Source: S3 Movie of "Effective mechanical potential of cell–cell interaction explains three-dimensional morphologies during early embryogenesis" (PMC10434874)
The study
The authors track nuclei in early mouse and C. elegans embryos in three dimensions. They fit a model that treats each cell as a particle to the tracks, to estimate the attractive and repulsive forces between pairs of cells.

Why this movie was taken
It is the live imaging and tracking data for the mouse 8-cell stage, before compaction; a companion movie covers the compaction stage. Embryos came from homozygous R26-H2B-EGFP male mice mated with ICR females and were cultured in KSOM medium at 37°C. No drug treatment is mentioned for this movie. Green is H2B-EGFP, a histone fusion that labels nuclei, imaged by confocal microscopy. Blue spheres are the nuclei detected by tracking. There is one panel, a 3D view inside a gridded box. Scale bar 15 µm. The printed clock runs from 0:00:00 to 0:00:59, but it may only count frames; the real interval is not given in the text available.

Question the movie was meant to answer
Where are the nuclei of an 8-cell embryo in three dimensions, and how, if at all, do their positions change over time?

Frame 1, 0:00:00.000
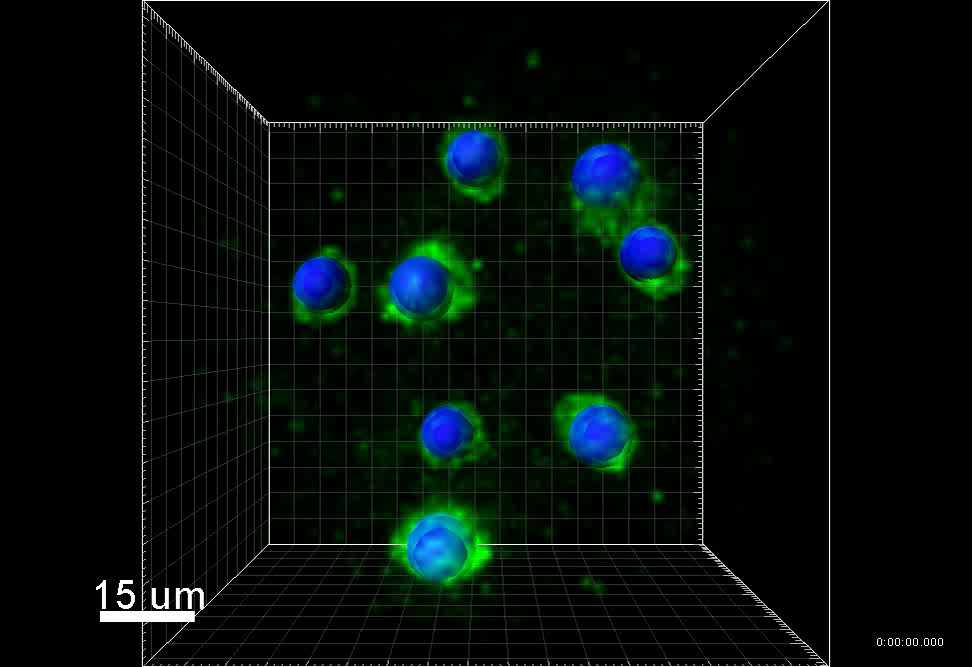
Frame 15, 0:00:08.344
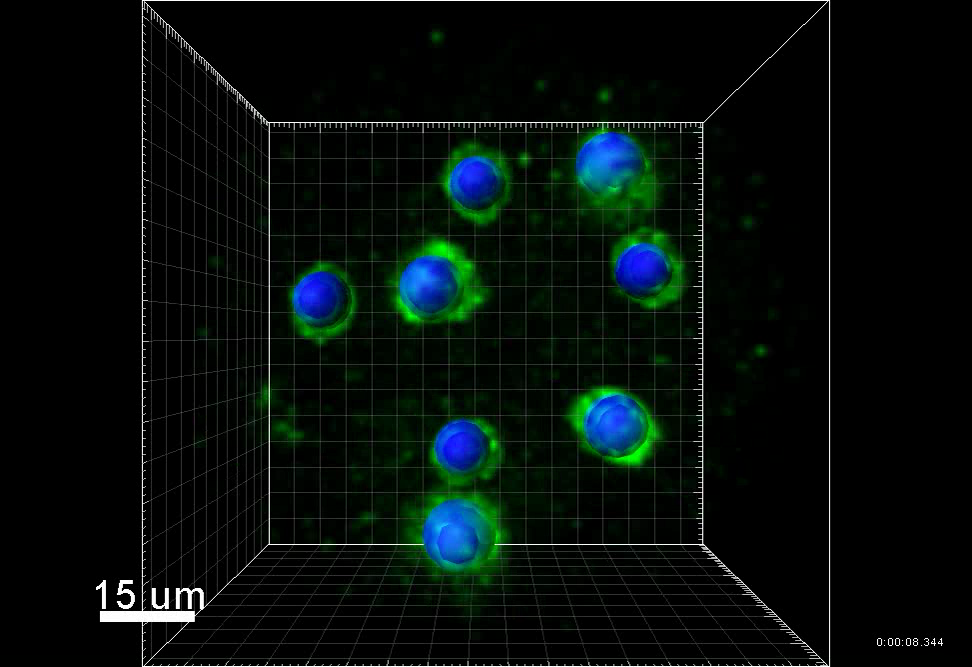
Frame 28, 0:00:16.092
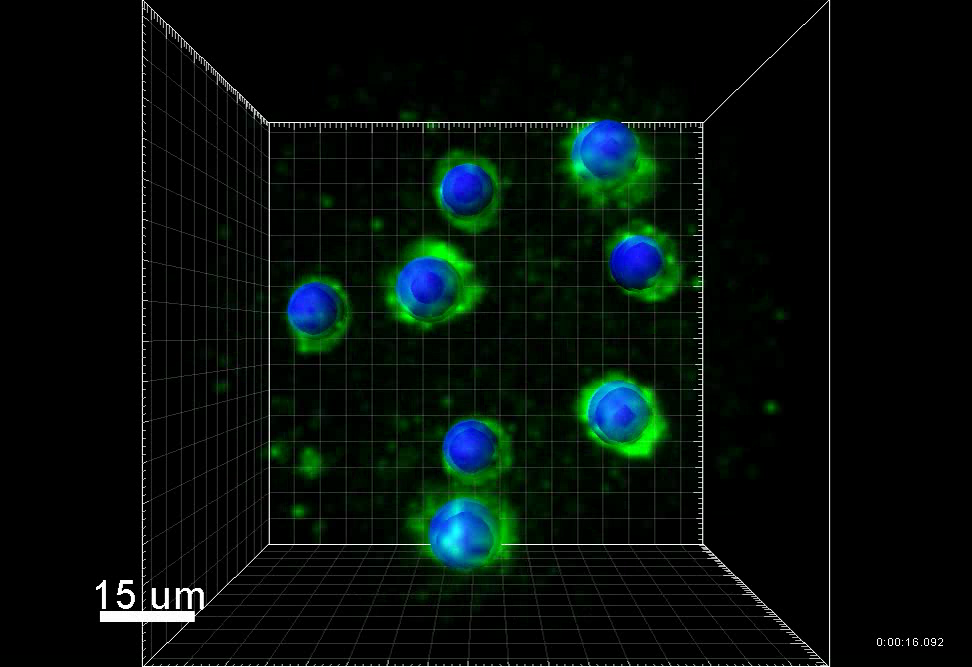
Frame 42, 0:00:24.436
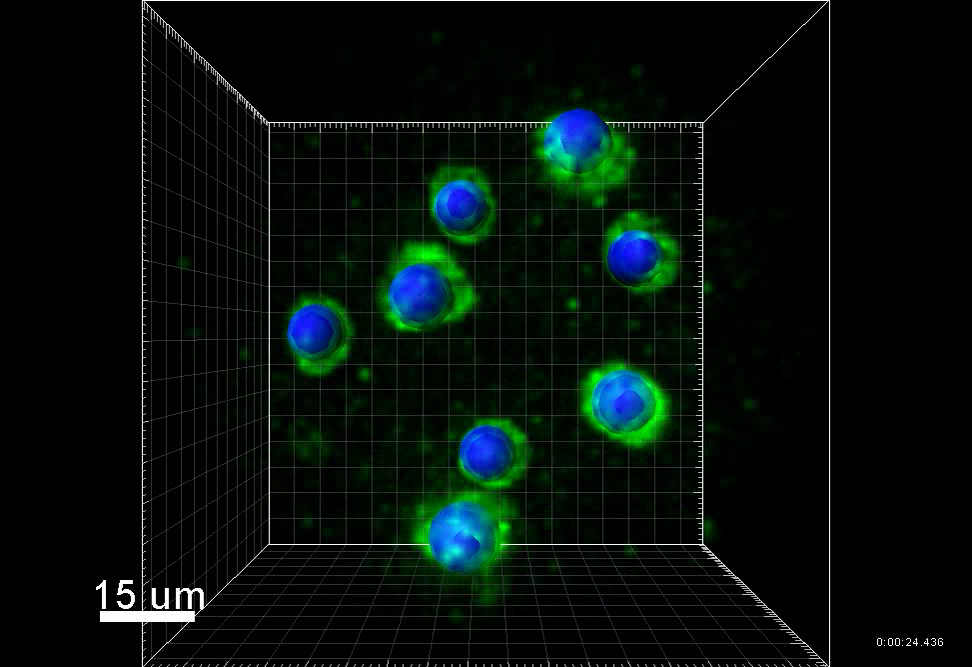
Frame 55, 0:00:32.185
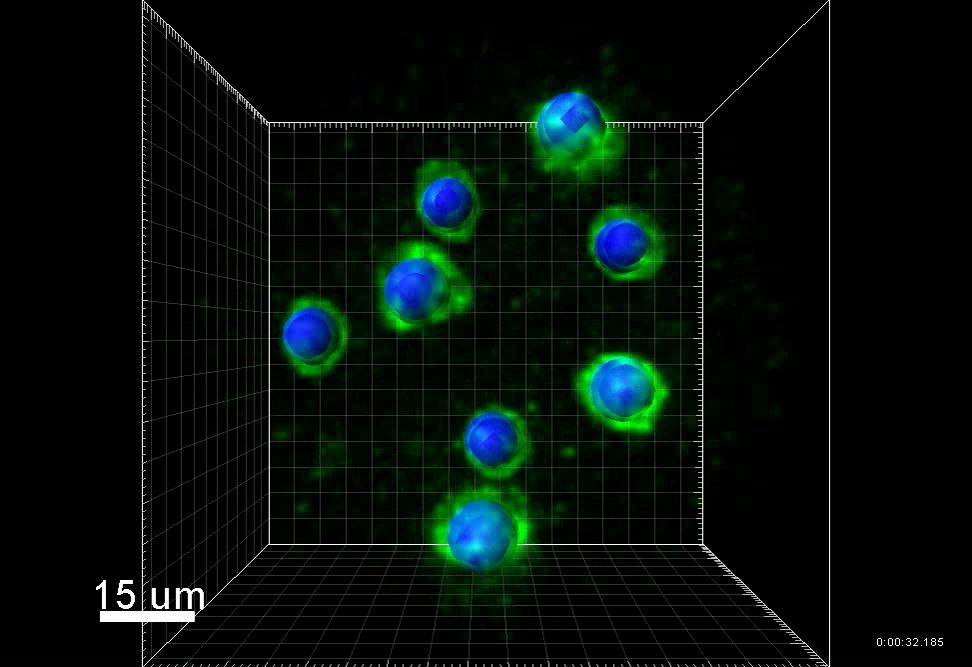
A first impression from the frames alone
One half of the embryo seems to draw together while the other half does not. The notes treat the deep lower to upper-right approach as an isolated pair and find no general convergence. Rough centre positions read from the sheets suggest a more regional change. The quadrilateral joining the four deep nuclei loses about one sixth of its projected area. Its lower to upper-right side shortens by about one fifth and its upper-left to lower distance by about one eighth. The near quadrilateral keeps its area or gains a few per cent. Averaging all eight cells would hide this. Established background: compaction raises tension at contact-free surfaces, and cells need not do this in step. Inference: the deep four blastomeres may start to cohere earlier, a local precursor of compaction. Alternatives are foreshortening of a deep quartet that is not flat as the embryo tilts, perspective changes if the two halves move apart in depth, or nuclear drift within cytoplasm.

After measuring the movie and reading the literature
Nuclei rearrange embryo-wide, not in one half
In this one eight-cell mouse embryo the four nuclei farther from the viewer end about 6% closer together in three dimensions and the four nearer ones about 4% farther apart, but the shortening is spread across both halves and is no larger than undirected nuclear movement could give.

The tests that could show early compaction cannot be run here: there is no membrane label, no second eight-cell embryo and no access to the raw tracks. What can be tested is whether the back half really contracts, and whether it is special.

It does contract. With all eight nuclei fitted in all 100 frames, the back quadrilateral loses 14% of its projected area and the front one gains 8%. The embryo also tumbles, so projection had to be removed. The drawn box calibrates the camera and sphere size gives depth. The force-map movie S5 is the same embryo from another direction with rotation cancelled: one labelling of 40,320 fits well, and the rotation needed reaches 27°, as S3 alone gives. The supplement says rotation was cancelled. Solved together, the back four contract 5.8% in radius of gyration and the front four expand 4.0%; rotation alone would cost only 4% of back area. Shifting time, dropping TOP or LOW from S5, or reweighting depth leaves this intact.

The back half is not special. Three of 6 back pairs shorten by more than 3%, but so do 7 of 16 back-to-front pairs and 1 of 6 front pairs. Mixed quartets contract 11%, and the split ranks sixth of 35. The front expansion depends on one nucleus, TOP. Giving each nucleus's own steps random signs reproduces the contrast in 6-15% of runs. That is borderline, and no back pair lengthens, so a weak regional effect is not excluded.

I first favoured a local event, a gap closing beside LOW. UR-LOW falls 17% in every variant, yet it was chosen after looking. A shortening as large as the strongest of 28 pairs occurs in 29-58% of random runs, and 4 of 14 close pairs shorten too. I therefore claim only an embryo-wide rearrangement of nuclei, in one embryo. Its cause is untested, and nuclei moving inside still cells would look the same.

The paper does not describe these movements but fits forces to them. Its pooled curve for this embryo has strongest attraction near 42 µm. Two pairs carry much of the line colour at 42-46 µm, but less at 38-42 and little at 46-50 µm, and the other embryos show troughs too. Figs 6 and S7 add no positions.

Uneven compaction is known (PMC9174281), as are unequal polarisation timing and embryo rotation. What is new is only the description of one embryo, over about three hours if each clock step is the stated three minutes (inferred).

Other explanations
1. Deep four cohering early (finding). For: deep Rg falls steadily; 3 of 6 pairs shorten, 0 of 6 lengthen. Against: the three close pairs (<36 µm) average 0.996; mixed quartets contract more; contrast p=0.06-0.15; S5 line colour deep 9.8±3.6, near 4.5±4.3, no clear difference. About 8%.
2. A directed local movement: gap beside LOW closes while TOP leaves. For: 2 of 2 deep pairs at 36-50 µm close, single-pair p<0.02. Against: fails correction for 28 pairs; the gap class is not special overall (4 of 6 pairs at 36-50 µm shorten); 4 of 14 close pairs also shorten, so neighbour spacing is not simply kept. About 15%.
3. Pure projection (tilt, perspective). Two-view contraction persists; rotation explains about 4 of 14 points of deep area. Under 3% as whole cause.
4. Nuclear drift inside still cells. After alignment nuclei move 2-6 µm. Not excluded, about 20%; a possible source of the rearrangement, so it overlaps with the preferred account.
5. Uniform strain: explains 24% of residual motion; insufficient.
6. Tracking or fit error. Matters for LOW-LOWEST, UL-R and TOP; UR-LOW is 0.83-0.84 in every variant. Under 5% for the deep contraction.

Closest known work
PMC10434874 (source, opened): same embryo; pooled attraction near 42 µm, rotation cancelled; which nuclei move is not described. Nearest overall.
PMC9174281 (opened): nearest biological result; in asynchronously dividing mouse embryos 22/34 did not flatten all blastomeres together. Same: compaction can be uneven. Differs: cell shape judged by eye, no nuclear distances.
PMC12685296 (opened): asynchronous 8-cell polarisation with contact angles. Differs: apical marker, no quartets.
PMC6340703 (opened): rotational and spatial drift in 9/19 embryos. Same: the tumble. Differs: no distances.
PMC7561472 (opened): blastomere geometry and YAP; no distance tracking.
PMC7864451, PMC11574361, PMC10703677: search results only.
Left as new: only the pair-by-pair description of one embryo.

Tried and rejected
- Gap closure beside LOW as a distinct event: rejected after the 28-pair null (29-58%).
- Depth from sphere size alone: same sign (-4.7%, +5.6%), noisier.
- By-eye matching of S5 to S3: 28-36 px rms; replaced by exhaustive search.
- Fixed S5 camera without rotation: error grows from 6 to 39 px.
- Tetrahedron volume: dominated by depth noise for the nearly flat deep four (168->555 µm³).
- Stronger attraction in the deep quartet from S5 colour: no clear difference.

